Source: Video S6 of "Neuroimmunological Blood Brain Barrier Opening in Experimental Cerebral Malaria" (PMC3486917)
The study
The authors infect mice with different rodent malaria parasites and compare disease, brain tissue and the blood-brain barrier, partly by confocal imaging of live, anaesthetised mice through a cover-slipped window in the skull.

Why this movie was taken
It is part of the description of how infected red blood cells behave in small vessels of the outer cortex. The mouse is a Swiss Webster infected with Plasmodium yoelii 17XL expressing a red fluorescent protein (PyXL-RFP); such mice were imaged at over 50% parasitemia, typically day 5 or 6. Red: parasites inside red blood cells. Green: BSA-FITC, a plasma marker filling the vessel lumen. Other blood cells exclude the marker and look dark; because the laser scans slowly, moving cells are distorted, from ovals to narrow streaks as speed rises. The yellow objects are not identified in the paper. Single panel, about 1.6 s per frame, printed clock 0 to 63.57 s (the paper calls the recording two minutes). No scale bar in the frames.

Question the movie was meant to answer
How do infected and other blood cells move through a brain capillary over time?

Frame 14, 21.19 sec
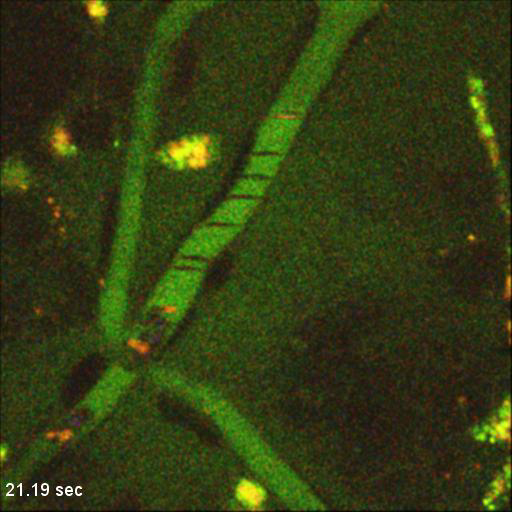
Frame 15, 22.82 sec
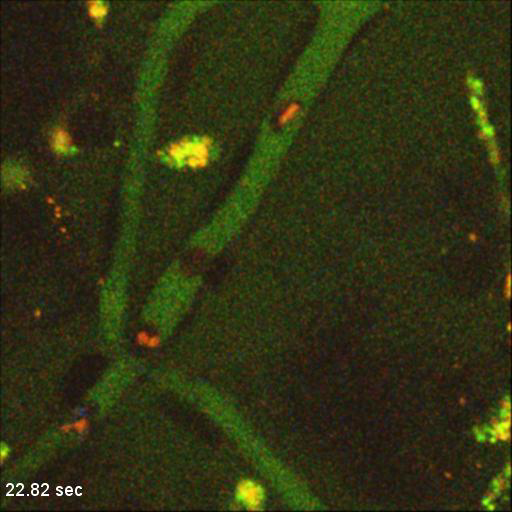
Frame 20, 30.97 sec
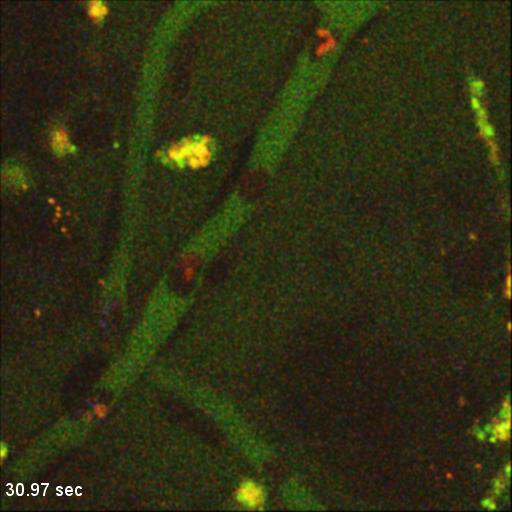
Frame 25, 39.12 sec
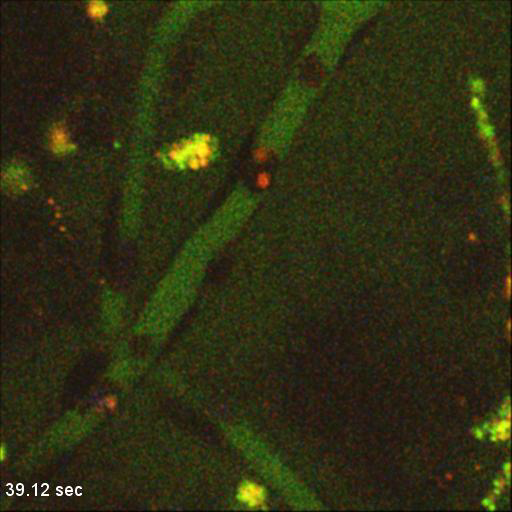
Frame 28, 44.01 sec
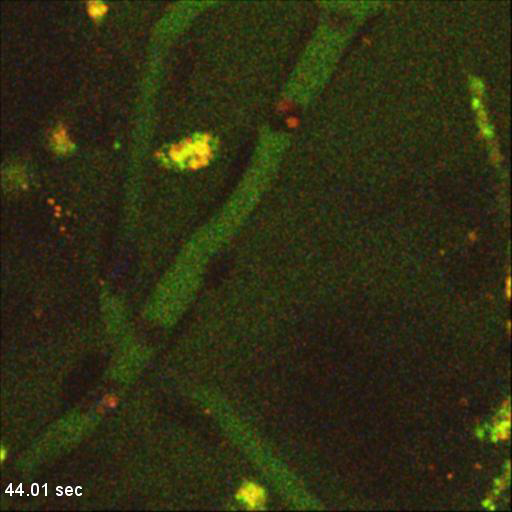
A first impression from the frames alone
The infected cell and its dark companion may be the plug that caused the long stall. The summary places the cause out of view. The frames allow a local cause. An RFP cell beside a marker-excluding cell appears in the supply branch in the scan where flow collapses. It creeps to just short of the junction, stays there through the crawl, and is gone when flow restarts. A block at this point of the network predicts what is seen: almost nothing arrives from the broader branch, the slimmer branch reverses and feeds the wide limb, and both switch back on release. In frame 1, also a crawl, a dark gap lies in the same branch while the gap in the slimmer branch moves toward the junction. The timing is seen; the causal role is inference. The pair could equally be a passive passenger stranded by a block upstream.

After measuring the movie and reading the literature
Stuck cell pair: flow plug or stranded passenger
In one of two flow stalls seen in a brain capillary network of a malaria-infected mouse, an infected cell and a companion filled the feeding branch for about 23 seconds and were gone within about 0.6 seconds of the restart, but the movie cannot show whether they caused the stall or were stranded by it.

The claim that an infected cell plugged this network could not be tested for order, and one check went against it. The movie has two stalls. The infected pair is in one; in the other, frames 1-2, the same branch holds a dark gap without parasite fluorescence, yet the side branch again runs toward the junction. An infected cell is therefore not needed for the pattern.

What is seen: the pair appears in 15 of 15 scans, frames 14-28, and in neither neighbour. It creeps about 9 um toward the junction until frame 21, then stops. Its companion is not just dark: it carries faint blue signal above every control region. The paper uses blue elsewhere for nuclei, platelets or parasite pigment but does not define it here, so its identity is open.

Evidence for a plug: no plasma gap is resolved beside the pair, and its green matches bleed-through on other infected cells. While it is stopped, wide-limb cells still crawl at about 2 um/s, fed by the side branch. Restart is abrupt, and the pair is gone within 0.64 s of it.

Evidence against: a passive cell stranded by an upstream block would move identically. Frame 14 shows a dip, a brief return of fast flow, then collapse, and the pair is scanned only 0.33 s later. Fast flow would have swept away a pair already lodged there. Plasma behind the pair did not fade as in the static left branch, a weak hint that it was not fully static. In frames 36-38 the right-hand background glow drops as in the stall while cells keep flowing, so wider inflow changes are possible, although that glow recovers after, not before, the restart. That the lower branch is the inlet is inferred from mass balance, not from streak tilt.

None of five other movies shows such a plug and release.

The paper reports the stall and blames infected cells passing through; its arrow marks a wide-limb cell while the pair lies unmarked in the same panel. It also concedes that crawling leukocytes might obstruct flow. Simulated occlusions predict lost inflow and reversal in connected branches, and spontaneous stalls occur in mouse cortex. For this one stall the pair, or one of its two cells, is a reasonable candidate, about 40%, for a known kind of event. Fast line scans on both sides of such a pair would decide.

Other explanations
1. Block or leukocyte plug upstream in the same branch, out of view; pair passive. About 33%. For: identical kinematics; a dip precedes the pair at this site; first stall without RFP; the paper cannot exclude crawling leukocytes. Against: needs an unseen object when lumen-filling ones are visible.
2. Regional or systemic inflow fluctuation (anaesthetised, hyperparasitemic mouse). About 22%. For: all branches slow together; background far from the vessels falls 58 to 45; blurring the in-plane vessels explains little of that pattern (R2 0.11, 0.48 with a constant); it dips again in frames 36-38 without a stall. Against: the side branch reverses rather than only slowing; right-hand glow recovery lags restart; glow may reflect bleaching, focus shift (1-1.5 px drift in frames 36-38) or shading.
3. The paper's reading, infected cells crossing the wide limb. About 5%. Against: those cells keep moving, the arrowed kind of infected cell is still in the limb in frame 29 after restart begins, and they do not explain the lower branch stopping.
4. Display, drift or splice artefact: rejected.

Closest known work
Nearest: PMC3486917 (opened), same movie: infected cells slow capillary flow, leukocyte obstruction not excluded. Left as new: the unmarked pair in the inlet branch, its blue signal, its timing, and side-branch reversal.
PMC4256476 (opened, passages): PyXL mice imaged the same way (here CBA/CaJ); leukocytes arrest in postcapillary venules, near-normal functional diameter in PyXL; no transient capillary plug in the passages read.
PMC8421069 (opened, passages): simulated single-capillary occlusion gives flow loss and reversal in adjacent vessels, citing in vivo occlusion with reversals. Same network logic, no malaria.
PMC12340613 (opened, passages): brief spontaneous capillary stalls with rapid recovery in mouse cortex; cause not imaged.
PMC8962364, PMC10495839, PMC11537984 (abstract openings only): capillary stalling and immune-cell trapping.

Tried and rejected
Streak tilt as proof of fast-flow direction: clear in the wide limb (upward) and side branch (away from the junction), ambiguous in the lower branch.
Bleaching of plasma behind the pair as a test of static flow: no trend, while the static left branch faded 73 to 57; this leans against fully static plasma behind the pair, but diffusion and depth confound it.
Blue plug at the same site in the first stall: frame 1 peak 41 against a null up to 40, not significant. The dark gap there is real, but two scans cannot say whether it is one fixed cell.
Lumen narrowing upstream in the stall: width unchanged, 19-20 px against 19.
Background glow as proof of a regional stall: it falls, but lags restart on the right side and can dip without a stall. On the far left it is too noisy to time.
S2 as a local-stall control: background too dark, slow branch fades steadily.

